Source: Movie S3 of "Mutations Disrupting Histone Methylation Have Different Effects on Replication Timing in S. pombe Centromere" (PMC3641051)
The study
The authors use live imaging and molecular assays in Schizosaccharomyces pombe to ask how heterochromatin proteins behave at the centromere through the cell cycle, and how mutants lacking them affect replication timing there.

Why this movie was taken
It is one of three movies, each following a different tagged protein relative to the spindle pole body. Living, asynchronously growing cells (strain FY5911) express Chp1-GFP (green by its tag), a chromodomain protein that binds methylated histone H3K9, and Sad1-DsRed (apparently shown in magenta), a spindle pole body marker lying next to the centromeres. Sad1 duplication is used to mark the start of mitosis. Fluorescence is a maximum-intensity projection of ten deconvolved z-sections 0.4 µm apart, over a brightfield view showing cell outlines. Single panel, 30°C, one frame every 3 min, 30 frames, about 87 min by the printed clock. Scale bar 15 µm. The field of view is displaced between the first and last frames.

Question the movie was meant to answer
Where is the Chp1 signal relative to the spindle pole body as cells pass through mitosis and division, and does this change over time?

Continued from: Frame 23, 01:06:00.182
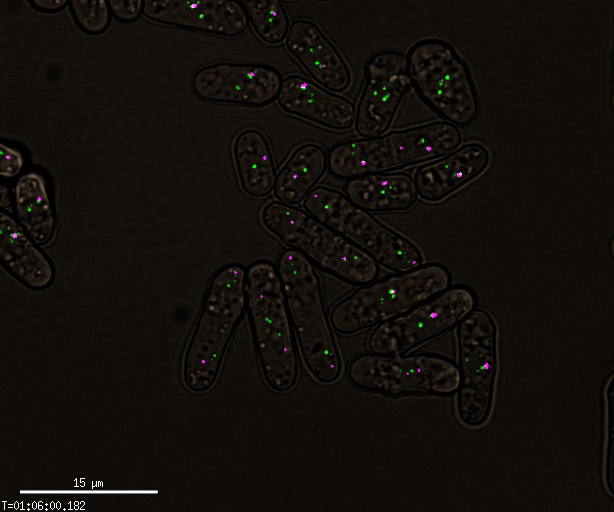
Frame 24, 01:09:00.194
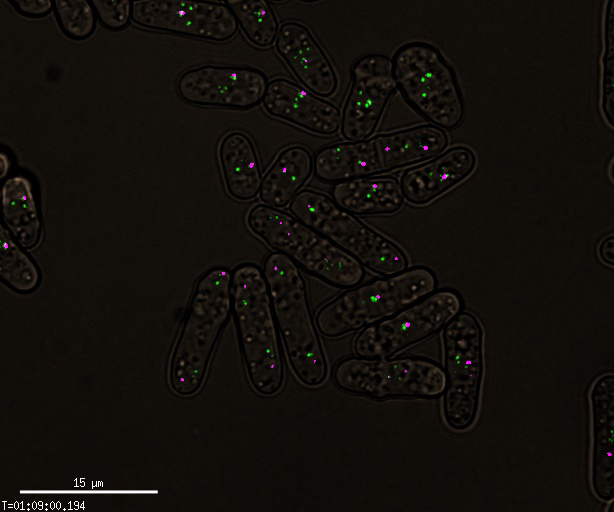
Two rods probably break down their spindles and let their daughter nuclei relax inward: Sad1 poles fall back from nearly 13 to about 11 µm apart in both the rod against the second mitotic rod and the fan's nearest outer rod. Chp1 now touches one pole in the first, while the other stays about 1.5 µm from its nearest clear focus. In the fan's rod, both foci close to under 1 µm from Sad1. Similar contact was transient in earlier cells, so this may be nuclear repositioning rather than stable centromeric recovery.

The fan's other two rods continue anaphase B, reaching about 12.3 µm (outer) and 9.2 µm (middle), with clear Chp1 still trailing by about 1–1.8 µm. The rod beneath the stacked pair shows Sad1 spots nearly 2 µm apart, though one is very faint, so mitotic entry remains probable only.

In the septated first rod, Chp1 touches Sad1 in both halves, weakly in one. In the second mitotic rod, faint Sad1 in one half and two small Sad1 spots in the other make contact hard to judge.

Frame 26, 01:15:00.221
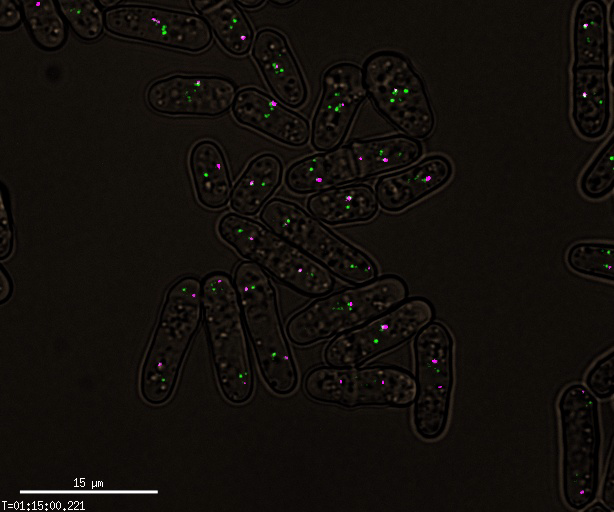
Four rods in the fan and beside it are leaving mitosis, with their spindles probably dismantled and daughter nuclei relaxing inward. Sad1 poles fall from about 12.3 to 8.4 µm apart in the fan's farthest outer rod and from 11 to 8.7 µm in the nearest; the middle rod peaks near 12 µm and just begins to retreat. Dim Chp1 now meets one pole in each outer rod while the other pole stays over 1 µm from any, so centromeric recovery starts unevenly.

The rod beneath the stacked pair is now clearly mitotic: its poles separate from about 2 to 4.5 µm with almost no Chp1. The upright rod beside it also has two poles, 3 µm apart, and only dim Chp1 between them; it was probably already mitotic at minute 69. In the stacked pair's upper rod, the bright Chp1 beside Sad1 breaks into several small scattered foci by minute 72, the same change that marked mitotic entry elsewhere, although only one Sad1 body is visible.

Chp1 overlaps Sad1 in both halves of a septated cell entering the field, supporting recovery around septation. In the septated first rod, one half keeps overlap while the other regains it and loses it again, leaving clear Chp1 about 1.3 µm away.

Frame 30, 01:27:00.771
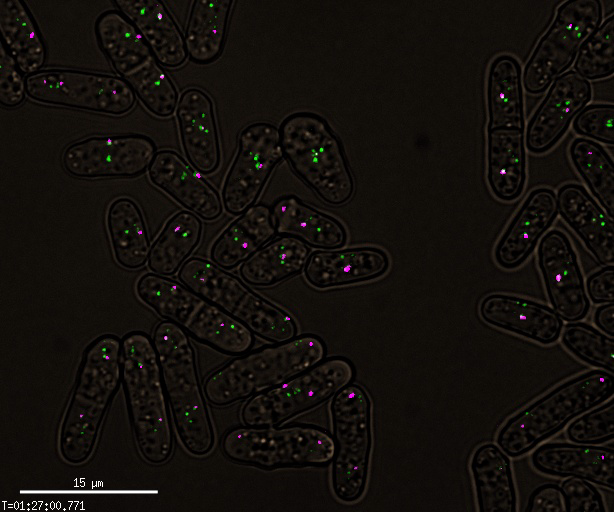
The fan rods now recover Chp1 at their poles after mitosis. As their poles draw in to about 6–8 µm, dim Chp1 foci come to overlap or touch nearly all six Sad1 bodies by minutes 84–87, about 15–20 minutes after maximal spindle length and before a clear septum. The signal is still weaker than in interphase, as expected if centromeric heterochromatin is being rebuilt.

A septum does not by itself mean recovery. The second mitotic rod has one by minute 78, and weak Chp1 meets both its poles at minute 81, but at minute 87 only a dim focus touches one and the brighter foci lie 1–2 µm from both. The first rod's daughters, now hinged apart, keep their brighter foci about 1 µm away, with dim Chp1 on Sad1. The septated cell that entered the field keeps overlap in both halves.

The rod beneath the stacked pair and its upright neighbour complete anaphase B, reaching about 10 µm at minute 84, then falling back to 8–9 µm. The pair's upper rod separates its Chp1 into two dim groups near opposite cell ends, with Sad1 visible ahead of only one. Its lower rod holds Chp1 on one Sad1 body until minute 81, splits its poles by minute 84 and has them 3 µm apart at minute 87.

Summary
In nearly all interphase cells followed, Chp1-bound heterochromatin overlaps or touches Sad1. This fits known centromere clustering beneath the spindle pole body, while separate foci are probably telomeres or other silent loci. In several rods, overlapping Chp1 moves with Sad1, suggesting a physical link.

At mitosis that arrangement breaks down. Two well-sampled rods separate their poles by minutes 6 and 39, and polar Chp1 falls within minutes. Their spindles lengthen slowly for about six minutes, then at about 1 µm per minute. The first reaches about 12.5 µm near minute 24 before its poles retreat, and the second peaks near minute 57. Eight more rods enter mitosis later, four of them around minutes 51–57. During anaphase B the clear Chp1 foci trail the poles, probably on telomeric heterochromatin.

Septa are faintly visible in the first rod by about minute 42 and clear in the second by minute 78. Chp1 returns to the poles as dim foci after the spindle has shortened: for good from minute 42 to 66 in the first rod, and by minutes 81–87 in the fan rods. This fits known disruption of heterochromatin in mitosis and its rebuilding in S phase (PMC5295031).

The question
The movie largely answers this. Chp1 sits at or beside Sad1 before mitosis (minute 45), although some rods, such as the upright one, keep their clearest focus about 1.5 µm away. After pole separation, contact is mostly lost (minutes 6–12, 42 and 51). Foci gather between the poles in several rods (minute 57), then trail them by roughly 1–3 µm (minutes 60–66); no elongating spindle measured in five rods carried more than a faint trace of Chp1 at a pole. Dim contact returns about 10–20 minutes after maximal length in most of them, but the second rod still lacks firm contact after septation at minute 87. This movie has no centromere marker, but in the companion Cnp1 movie centromeres also leave the poles early in mitosis and are back at them as the spindle lengthens. Displacement could therefore explain early loss, whereas bare poles in anaphase most likely mean that Chp1 is low on the centromeres themselves. Three-minute sampling and weak signal leave the exact return time uncertain.

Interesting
1. The first rod acquires a small extra Sad1 spot by minute 18, and it is still between its main poles at minutes 45 and 60. At minute 87 one daughter contains two Sad1 spots. It could be a Sad1 aggregate or a pole fragment. I am fairly sure it persists, but unsure what it is; fainter extra spots come and go in an older neighbour too. Co-imaging Cut12 or Sid4 with tubulin, then electron microscopy, would test this.

2. Chp1 foci remain visible in anaphase while the poles stay nearly bare, so mitotic release may be locus-selective. In a rod of the companion Swi6 movie, Swi6 also scatters in early mitosis but is back at both poles while they are still moving apart, so Chp1 may return to centromeres later than Swi6. I am moderately confident of the first point and less of the second. Adding Taz1 (telomere) and Mis6 (centromere) markers, with and without phosphorylatable H3S10, would separate selective loss from movement.

3. Daughter nuclei rebuild polar Chp1 unequally: in the first rod both halves keep contact from minute 42 to 66, but by minute 57 the focus in one is about twice as bright as in the other. Heterochromatin may recover independently in each nucleus, although focus could contribute. My confidence is low to moderate. Faster volumetric imaging with centromere and replication markers, tracking both sisters, would test it.

